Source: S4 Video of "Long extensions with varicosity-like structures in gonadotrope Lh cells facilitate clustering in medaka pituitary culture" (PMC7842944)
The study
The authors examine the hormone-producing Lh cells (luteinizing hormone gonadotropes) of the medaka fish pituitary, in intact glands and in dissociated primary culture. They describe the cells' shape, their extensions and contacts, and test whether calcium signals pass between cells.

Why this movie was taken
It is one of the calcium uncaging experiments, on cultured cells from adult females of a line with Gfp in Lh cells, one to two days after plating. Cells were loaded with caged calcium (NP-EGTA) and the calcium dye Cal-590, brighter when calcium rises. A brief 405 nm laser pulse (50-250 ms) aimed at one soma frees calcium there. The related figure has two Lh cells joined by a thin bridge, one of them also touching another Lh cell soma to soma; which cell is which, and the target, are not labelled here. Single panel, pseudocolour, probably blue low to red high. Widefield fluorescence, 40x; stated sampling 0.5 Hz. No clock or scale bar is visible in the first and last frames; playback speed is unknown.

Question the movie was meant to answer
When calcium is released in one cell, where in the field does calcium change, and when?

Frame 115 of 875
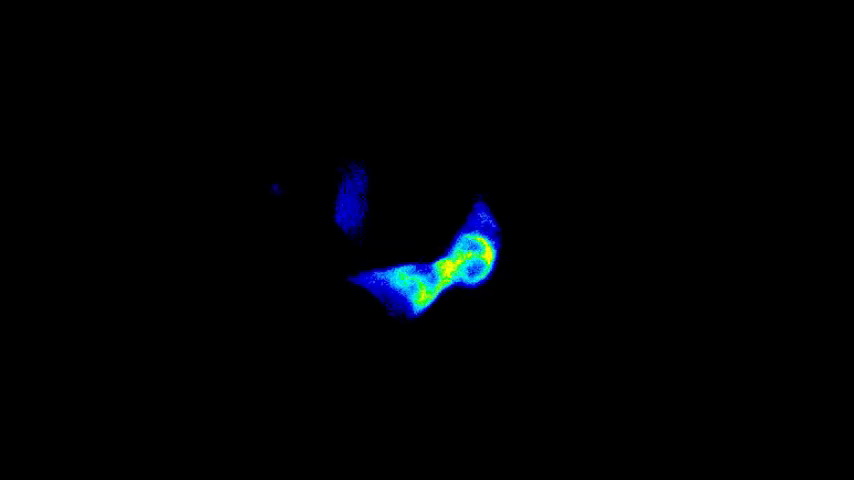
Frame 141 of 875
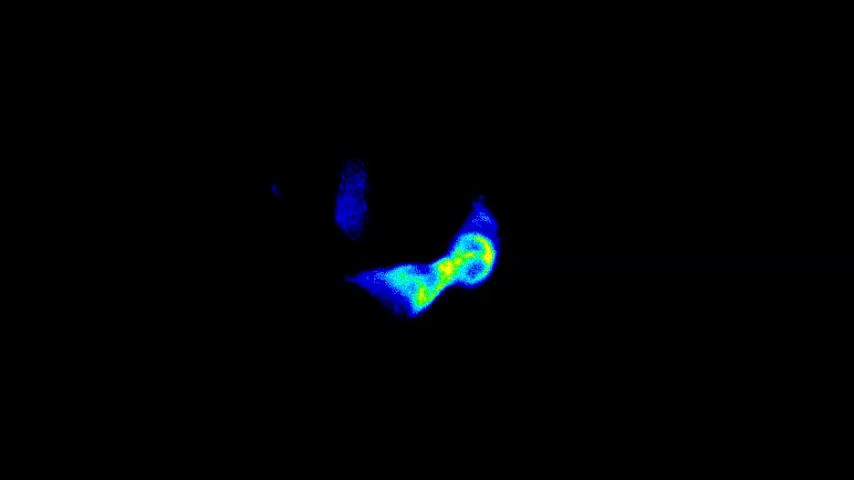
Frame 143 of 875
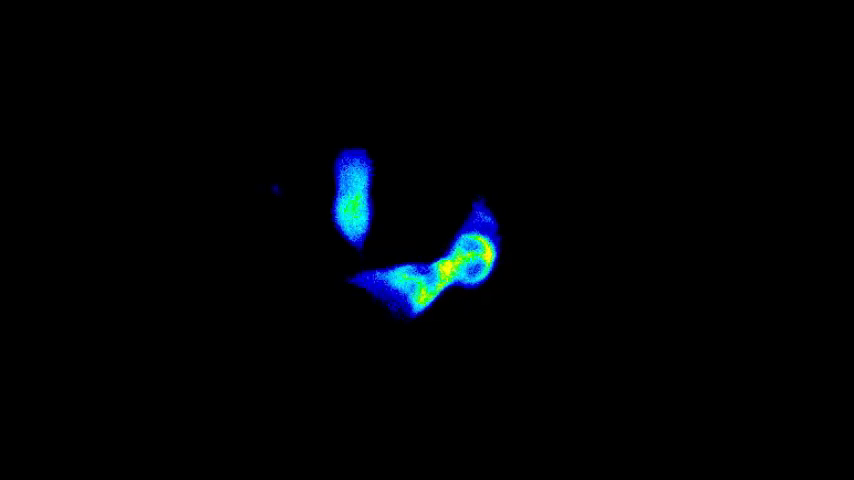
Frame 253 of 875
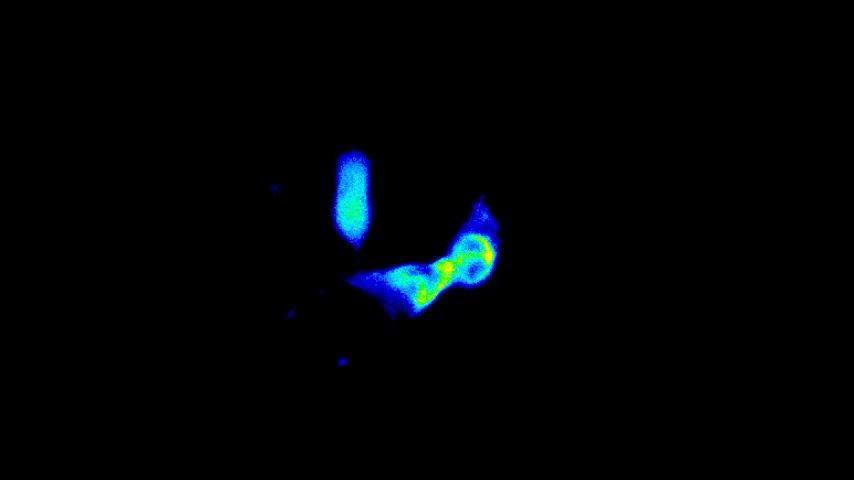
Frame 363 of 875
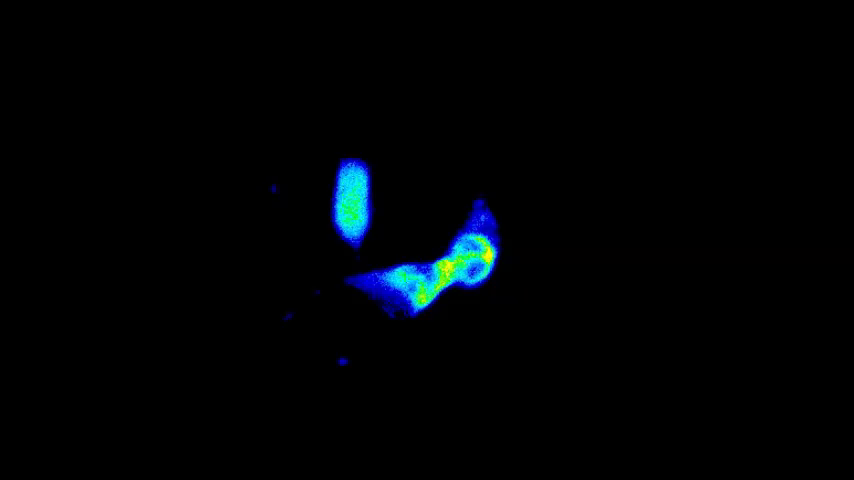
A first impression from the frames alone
Delayed signal leaves the raised cell along a thread and continues as a faint line around its neighbour's tip and far margin, without filling the neighbour. Seen: the separate cell jumps between frames 141 and 143. The thread then fills toward the tapering cell, crosses the gap by about frames 150-200, and a faint line rises past the landing site around the tapering cell's tip and far margin. The cytoplasm just inside that margin and the main body do not rise. Established: stray 405 nm light or direct uncaging would act at once, not in this order. Inference: the separate cell's extension may run on along its neighbour's surface, or calcium may enter only a thin edge compartment of the neighbour and be cleared there. The first would make this a contact that looks like coupling but is not. The second would be local, subthreshold coupling.

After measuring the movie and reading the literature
Calcium signal skirts a neighbour without filling it
In one recording of one fish pituitary cell, released calcium ran down a thin bridge and a faint line then brightened across the tip and far edge of the neighbouring cell within a few seconds while its interior did not, perhaps because the first cell's thin extension lies over its neighbour.

A laser pulse released calcium in one medaka Lh cell that is clustered with a second Lh cell and joined by a thin bridge to a third, tapering one. The paper concludes that calcium passes between touching somas but not across the bridge.

The movie, a single event, holds one more detail. After the pulse a thin line brightens from the bridge across the tapering cell's tip and along its far margin. The margin reaches about +41 display units; 14 pre-pulse windows gave -7 to +10. The line stays 4-5 pixels wide, and the band 5-7 pixels inside never rises in 8 windows over about 450 frames. It is late: equally dim pixels at the stimulated soma are at full height in frame 143, when the margin is still at baseline, with half-rise at frame 150 (CI 147-155). That excludes direct light and compression delay.

Several measurements count against a simple story. A 1-2 pixel local movement of the cell's edge could produce about half of the rise; it fits 2 of 5 pieces better than a line does, and worse in 3 of 5. A small patch at the far cell's upper tip rises too, having begun to creep up before the pulse, and is unexplained. The pieces of the margin cannot be put in order. The thread fades while the nearest margin piece keeps growing. S3, the only other uncaging movie, has no margin line.

The best explanation, at about 60%, is that the stimulated cell's extension passes over its neighbour and lies along its edge. Narrowness, lack of inward spread and a lag like that along extensions in S3 favour it. S1 shows one contact where a bright Lh extension lies over a dim Lh soma. Who owns the line is untested: it needs a membrane label for each cell or electron microscopy. Remote swellings, one of them the extension the authors could not assign, may belong to the same process (about 40%), but no signal is seen linking the line to the lower one, and only a faint late one towards the other.

Edge movement (15%) and a rise confined to a thin edge of the neighbour (12%) remain. S3's neighbour does brighten locally at the contact, 1.32 of baseline against at most 1.06 in 72 overlapping patches, but an overlying extension would look the same.

The paper's conclusion of no transfer stands. What is added is one case suggesting that a bridge can be a passing contact; the extension's calcium travel itself is already in the source paper.

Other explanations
1. Local outward movement or deformation of the neighbour's edge, 15% as the main cause (likely a contributor). For: a free local fit explains about half of the rise, and a 1.4 px shift fits 2 of 5 pieces better than a line. Against: 3 of 5 pieces and the bump in the last piece need a line; the rest of the cell shifts 0.3 px or less.
2. Calcium rise in a thin edge compartment of the neighbour (local, subthreshold coupling), 12%. For: lag, location at the contact, margin outlasting thread; in S3 the neighbour's corner at the contact reaches 1.32 of baseline against 0.88 +/- 0.07 (max 1.06) in 72 partly overlapping patches of the same cells. Against: no inward spread, and an overlying extension predicts the same S3 rise.
3. A third, GFP-poor cell's process along the margin, 8%. For: the lower-left part of the neighbour and the spindle look grey. Against: continuity with the thread.
4. Direct or stray 405 nm uncaging, under 2%: the margin is at baseline in frame 143; S1 Fig shows no response 5 micrometres outside a soma.
5. Compression or display delay, under 3%: the equally dim halo updates at once. Clipping does affect the dots.

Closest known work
PMC7842944 (source; opened) is the nearest. Same: calcium runs along an Lh cell's extension with a 1-5 s lag without entering the connected cell; unassigned extension signals; an extension orbiting a non-Lh soma. Left as new: in one event, a signal that continues over and along a neighbouring Lh cell, offering a possible assignment of the unassigned extension.
PMC3469499 (opened, passages): nanotubes pass depolarisation and sometimes calcium from astrocytes to neurons, linked to connexin 43 and local influx through voltage-gated channels. Model for the coupling rival; there the receiving cell itself responds.
PMC4815020 (opened, passages): fish LH cells are dye-coupled at close contacts; FSH cells touch by long processes. No calcium along a process lying on a neighbour.
PMC7040568 (opened, passages): medaka Lh and Fsh cells form networks by extensions; calcium data are Gnrh responses.
PMC5709493 (not opened; abstract only): nanotubes with gap junctions at their ends.
Searches of titles and abstracts found no pass-by contact of this kind in pituitary cells; that is a limited search.

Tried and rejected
Wave ordered along the margin: not resolvable. Rigid movement of the whole neighbour: rejected. Local edge movement: tested later and only partly rejected, 3 of 5 pieces against it and 2 of 5 for it; the first version of this report put it too low. Far upper-tip patch as edge movement: not explained by a shift. Compression delay: rejected. First point regions m2 and m4 missed or clipped the line and were replaced by perpendicular profiles. First S3 jump frame (149) was wrong, corrected to 83. Margin line in S3: not seen. Signal linking the line's end to the lower dot: not seen. S2 was opened for more contacts but appears to show the same field as S1.

